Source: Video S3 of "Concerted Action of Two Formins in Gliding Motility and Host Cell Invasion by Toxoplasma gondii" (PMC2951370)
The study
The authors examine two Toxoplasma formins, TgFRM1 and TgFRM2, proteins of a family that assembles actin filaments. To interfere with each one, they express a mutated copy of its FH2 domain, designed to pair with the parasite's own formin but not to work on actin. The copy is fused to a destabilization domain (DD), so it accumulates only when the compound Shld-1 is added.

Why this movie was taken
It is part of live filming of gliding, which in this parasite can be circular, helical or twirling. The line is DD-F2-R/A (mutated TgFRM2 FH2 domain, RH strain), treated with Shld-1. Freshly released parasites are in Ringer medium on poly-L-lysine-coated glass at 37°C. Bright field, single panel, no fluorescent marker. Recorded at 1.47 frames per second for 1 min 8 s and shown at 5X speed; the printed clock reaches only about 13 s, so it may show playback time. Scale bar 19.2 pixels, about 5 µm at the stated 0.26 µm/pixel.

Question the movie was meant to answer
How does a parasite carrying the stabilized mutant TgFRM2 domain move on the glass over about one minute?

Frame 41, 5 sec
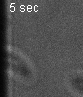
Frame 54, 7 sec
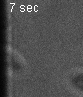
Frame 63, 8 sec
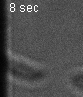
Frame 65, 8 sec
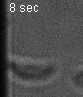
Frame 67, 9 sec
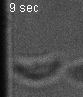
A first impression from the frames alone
The parasite pulls back, re-emerges to nearly its starting place in the same orientation, and only then rolls and glides away. Frames: after a long rest the exposed end withdraws abruptly (43 to 46), stays short through about 54, and comes out again (57, 60). By frame 60 the profile resembles the resting one, with the same flank bowed outward. Only between 60 and 63 does the profile change and sustained travel begin. The withdrawal and return therefore seem to share one track, and the roll follows them. The notes treated the pull-back and the glide as one reversal, but a near-complete return before the roll separates them. Established: tachyzoites usually glide apical end first, and back-and-forth patch gliding has been described. Inference: a tethered or elastic adhesion may be loaded and released before a productive grip forms, or the motor may reverse briefly. Most of the body is hidden, so pivoting or rocking could look similar.

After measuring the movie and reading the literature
Parasite end jerks back, then glides off forward
In one filmed Toxoplasma parasite, the visible end rests for about 28 seconds, jerks back about 2.5 micrometres, waits roughly seven seconds, then comes out close to the same line but already slightly turned, speeding up without a stop into its glide.

This is one event in one half-hidden parasite. It repeats in none of the four other movies, and only one of those could be tested by measurement. The tests that would settle the cause (whole-cell view, end marker, adhesion marker, faster frames) cannot be run here.

A tachyzoite carrying the stabilised mutant TgFRM2 domain lies mostly outside the left edge of the field. Its visible end is still for about 28 s, to within about 0.4 px. It then jerks back along its own axis by 9.6 px, or 2.5 um, nearly two thirds of it in the single step from frame 43 to 44, with a decelerating tail. It stays short for roughly 7 s and comes out again from frame 57. The neighbouring parasite does not share the jump and frame noise is normal, so stage movement or a splice is unlikely.

The first reader's second claim, a near-complete return in the same orientation with the roll only afterwards, does not hold. The return is one continuous acceleration: 0.8, 1.75, 2.9, 6.3 and 13.5 px from the plateau at frames 57-61. At frame 60 the tip is still about 0.9 um short; by 61 it has passed the resting place without pausing. Paths lie within 1 px in a translation-only fit, but differ by 1.5-1.9 px and about 4-6 degrees at matched extension when rotation is allowed, against noise of 0.21 px and 0.74 degrees. Turning therefore begins during the return, although the large profile change does come at 60-62.

The best reading, at about 55%, is a single backward slide followed by an ordinary forward glide. Movement follows the body axis (about 29 against 30 degrees). Against it, a rigid shift does not fully reproduce the withdrawn profile (r 0.925, rising to 0.943 with rotation and scale). A lifting or rocking end remains possible (25%): in Video S5 one end shortens and re-extends while the other pole stays nearly put. Elastic recoil (15%) would give the decaying tail, but so would a stalling motor.

The untreated S1 cell never reverses in 99 steps, S2 starts gliding with no pull-back in sampled frames, and S4 could not be tracked. With one treated TgFRM2 cell no link to the mutant can be made, and FRM2/3 knockouts glide normally.

In Figure 5 and the passages examined, the source paper does not mention the pull-back. Back-and-forth patch or pendulum gliding is already published, including a cell that later glides helically. What is left is a small, real, single example of a known kind.

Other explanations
1) Tip lifts or body rocks/twirls about a hidden attachment, so it looks shorter (25%). For: S5 looks like this with one pole nearly fixed; withdrawn profile is not a rigid copy; rim positions at the field edge hardly move; normal twirling is reported in these mutants. Against: the best axial scale is 1.23-1.28, not the compression simple foreshortening gives (weak, since scale trades off with the tapered tip); no bright lifted-end spot. 2) Passive elastic recoil after an adhesion lets go (15%). For: most of the pull-back in one frame, then decay with roughly 0.3-0.5 of the remainder left per frame at first. Against: only 3-4 points at 0.68 s and no force or adhesion marker; a stalling motor would look the same. 3) In-plane pivot about a hidden anchor, drift, splice or focus jump (5% together): the tip moves along the axis with only 5-7 deg rotation; neighbour and noise tests are negative. Mutant TgFRM2 effect: a separate question, not testable with one cell; later FRM2/3 knockouts glide like wild type.

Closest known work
Nearest, opened in passages: PMC11631758: back-and-forth 'patch' or 'pendulum' gliding of Toxoplasma, including one cell that goes back and forth, then minutes later glides helically and twirls; linked to reduced actin turnover. Same: reversal along the body and a switch to productive glide. What is left as new: only the detail of one abrupt pull-back with a 7 s pause directly before one glide, n = 1. PMC9839348 (opened, passages): stationary adhesion sites; cites Pavlou 2020 (not opened) for spring-like microtubule forces in 2D motion; no backward snap in passages read. PMC6372287 (opened, passages): FRM2/3-KO gliding like wild type; argues against an FRM2-specific cause. PMC5242020 (opened, passages): motility boosts and attachment; no matching pull-back in passages read. PMC3078074 (ADF knockdown): could not be opened. PMC2951370: source, opened.

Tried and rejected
Rigid, rotating and scaling registrations with a noise-based null. Kymographs at fixed columns to see whether the body base moves: edge rims stay near 48 and 72-73 through the withdrawal; translation of the tapered profile roughly predicts this and so does a tilt about a fixed base, so it does not decide. Automated tracking failed or was unreliable in S2, S4 and S5; the 'reversals' listed in a check are segmentation errors, also for S1, where the later angle track replaces them. Rejected: complete return before the roll; exact retrace. Searches 19-21, 27-29, 37-38 found no description of a snap-back before glide onset.

